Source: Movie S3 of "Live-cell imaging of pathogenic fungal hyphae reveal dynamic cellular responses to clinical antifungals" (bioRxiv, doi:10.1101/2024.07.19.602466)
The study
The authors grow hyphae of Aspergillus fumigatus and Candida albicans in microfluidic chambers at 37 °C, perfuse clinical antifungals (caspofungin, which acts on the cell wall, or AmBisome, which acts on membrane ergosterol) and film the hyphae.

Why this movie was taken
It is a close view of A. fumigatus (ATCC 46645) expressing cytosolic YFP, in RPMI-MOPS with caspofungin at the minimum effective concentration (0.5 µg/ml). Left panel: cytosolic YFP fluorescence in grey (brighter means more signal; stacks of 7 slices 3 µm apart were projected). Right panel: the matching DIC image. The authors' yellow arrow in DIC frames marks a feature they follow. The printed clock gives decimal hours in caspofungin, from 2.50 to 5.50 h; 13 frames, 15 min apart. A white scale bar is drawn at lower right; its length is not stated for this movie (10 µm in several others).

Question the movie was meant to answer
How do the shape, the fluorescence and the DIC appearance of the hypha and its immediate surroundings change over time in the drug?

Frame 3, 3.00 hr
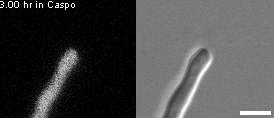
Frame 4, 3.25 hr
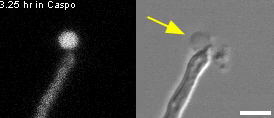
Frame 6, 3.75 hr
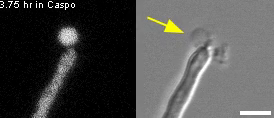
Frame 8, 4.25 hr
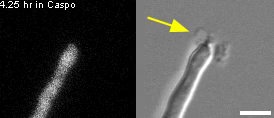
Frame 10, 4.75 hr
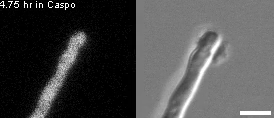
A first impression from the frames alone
Expelled sphere keeps size and YFP for at least 30 min, loses all YFP within one interval, then leaves a lasting DIC outline. Frames: diameter and YFP are nearly constant from 3.25 to 3.75 h, YFP is gone at 4.00 h, and a smaller faint outline persists to about 4.50 h. Constant size before loss argues against steady osmotic swelling to failure, since a naked cytoplast far from osmotic balance should swell or shrink. Inference: the sphere had equilibrated with the medium and then failed abruptly, or carried a thin shell of nascent wall or matrix that outlasted its contents. A lasting envelope would be unexpected for a bare lipid vesicle.

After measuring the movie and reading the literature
Burst fungal tip's cytoplasm bubble empties suddenly
One bubble of cytoplasm pushed out of a burst fungal tip kept its size and fluorescent protein for three frames, then lost nearly all of the protein within 15 minutes and left a faint outline; only 1 of 6 measured bubbles followed this whole sequence, and what bounds the bubble and why it emptied were not tested.

Not tested, and not testable here: what bounds the sphere and why it empties. There is no membrane, wall or dye-entry marker, no osmotic change and no fast imaging.

Caspofungin weakens the growing tip of an Aspergillus hypha and turgor bursts it. Here the burst leaves granular debris and a round drop filled with YFP. The first reader's observation holds for this one drop. At 3.25-3.75 h it measures 17.7-17.9 px with a plateau of 195-200, while the hypha behind nearly doubles in brightness. At 4.00 h about 2% remains. A weaker DIC rim is found at 4.00 and 4.25 h, and none before bursting. Three corrections: DIC contrast was already falling while YFP was flat; a smaller ghost is only suggested, at 4.25 h; by 4.50 h the outline is a faint cap seen by eye.

The sequence is not general. Among 6 spheres measured in three movies, all of it occurs in 1. Sudden loss occurs in 2: here and Movie 1 hypha a, whose sphere first changed shape, shrank and brightened; whether it left a ghost could not be judged. Two faded slowly: S2 right, which swelled 24 to 34 px and then dimmed at 29-34 px, and S2 b, which stayed near 9-10 px. Movie 1 b lasted 4.75 h, with a 25% decline in its last frames, and one merged with its hypha.

Constant size at 15-min steps argues against continuous swelling, not against a brief one. An outline does not need a wall. The simplest account is a sealed drop of cytosol whose membrane fails (60%). Against it, S2 right went from faint to bright as its hypha brightened, so some drops exchange with the hypha. Drainage (18%) therefore stays open, although in-view signal fell from 178k to 131k across the loss; that budget is indicative only, since stacks were projected by standard deviation. A wall or matrix shell is about 10%.

The authors already report that the mass may contain cytosol and loses fluorescence and optical density within 45 min. The journal version, PMC12884456, calls it APES and finds no effect on recovery time. Figures 1-3 do not show this hypha. What is left is one measured trace, a residual rim, and mixed fates in 6 spheres. Bacteria under osmotic shock show comparable bursting, leaking and ghosts. A real but mostly ordinary finding; membrane and wall dyes with fast imaging would decide.

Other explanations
1) Drainage into, or exchange with, the hypha: about 18%. For: loss coincides with hyphal recovery (tip YFP 99 to 128); S2 right shows a sphere refilling. Against: hypha signal in view rose 91k to 114k before the loss and 114k to 125k across it, versus about 57k lost; in-view total fell 178k to 131k. Non-linear projection and cropping mean not excluded. 2) Thin new wall or matrix shell: about 10%. For: outline after YFP loss; Movie 1 b lasts 4.75 h. Against: rim weakens and is displaced by the regrowing tip; S2 right could still expand; Movie 1 b also declines 25% at the end (4222 at F30 to 3177 at F33); remnants of membrane or organelles also give outlines. No wall stain. 3) Sphere swept off or out of focus: about 9%. For: it had moved 3.8 px earlier. Against: rim stays on site (left and upper edges within about 2 px), debris stays put, 7 slices at 3 um. 4) Bleaching, scaling, repeated frames: about 3%. Against: local, abrupt, hypha brightens, frames differ.

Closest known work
Nearest: PMC12884456 (opened in part), same study and same structure. Left as new: a size/brightness trace of this one sphere, the residual DIC rim, and differing fates among 6 spheres. Nearest by mechanism: PMC3869158 (opened in part): E. coli on osmotic downshock burst, leak leaving a faint ghost, or lose GFP and stay phase-dark. Same: soluble protein lost with an outline left, mixed fates; differs: walled bacterium, seconds. PMC4576100 (opened in part): caspofungin tip bursting and regrowth in A. fumigatus; no expelled sphere in the passages returned. PMC13321839 (keyword reading): tip lysis and chitin; none returned. PMC7426166, PMC11069582, PMC3334906: abstracts only. That fungal protoplasts burst to ghosts is established knowledge; I opened no fungal paper testing it.

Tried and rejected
Bleaching (two S2 neighbours steady); repeated or saturated frames; removal by flow. Drainage was disfavoured, not rejected. Failed tests: whole-arc DIC search locked onto the hypha; ray fit and a YFP-centred radial scan both failed to size S2 right's DIC rim (frames before the sphere gave 4-8 grey levels from the hypha alone), so that rim is by eye. Movie 1 a ghost test is inconclusive: DIC texture at the site stays raised at F21-F23 (1.8-3.5 versus blank 0.8-0.9), but the hypha tip intrudes. Early Movie 1 tracking caught a letter and was redone.

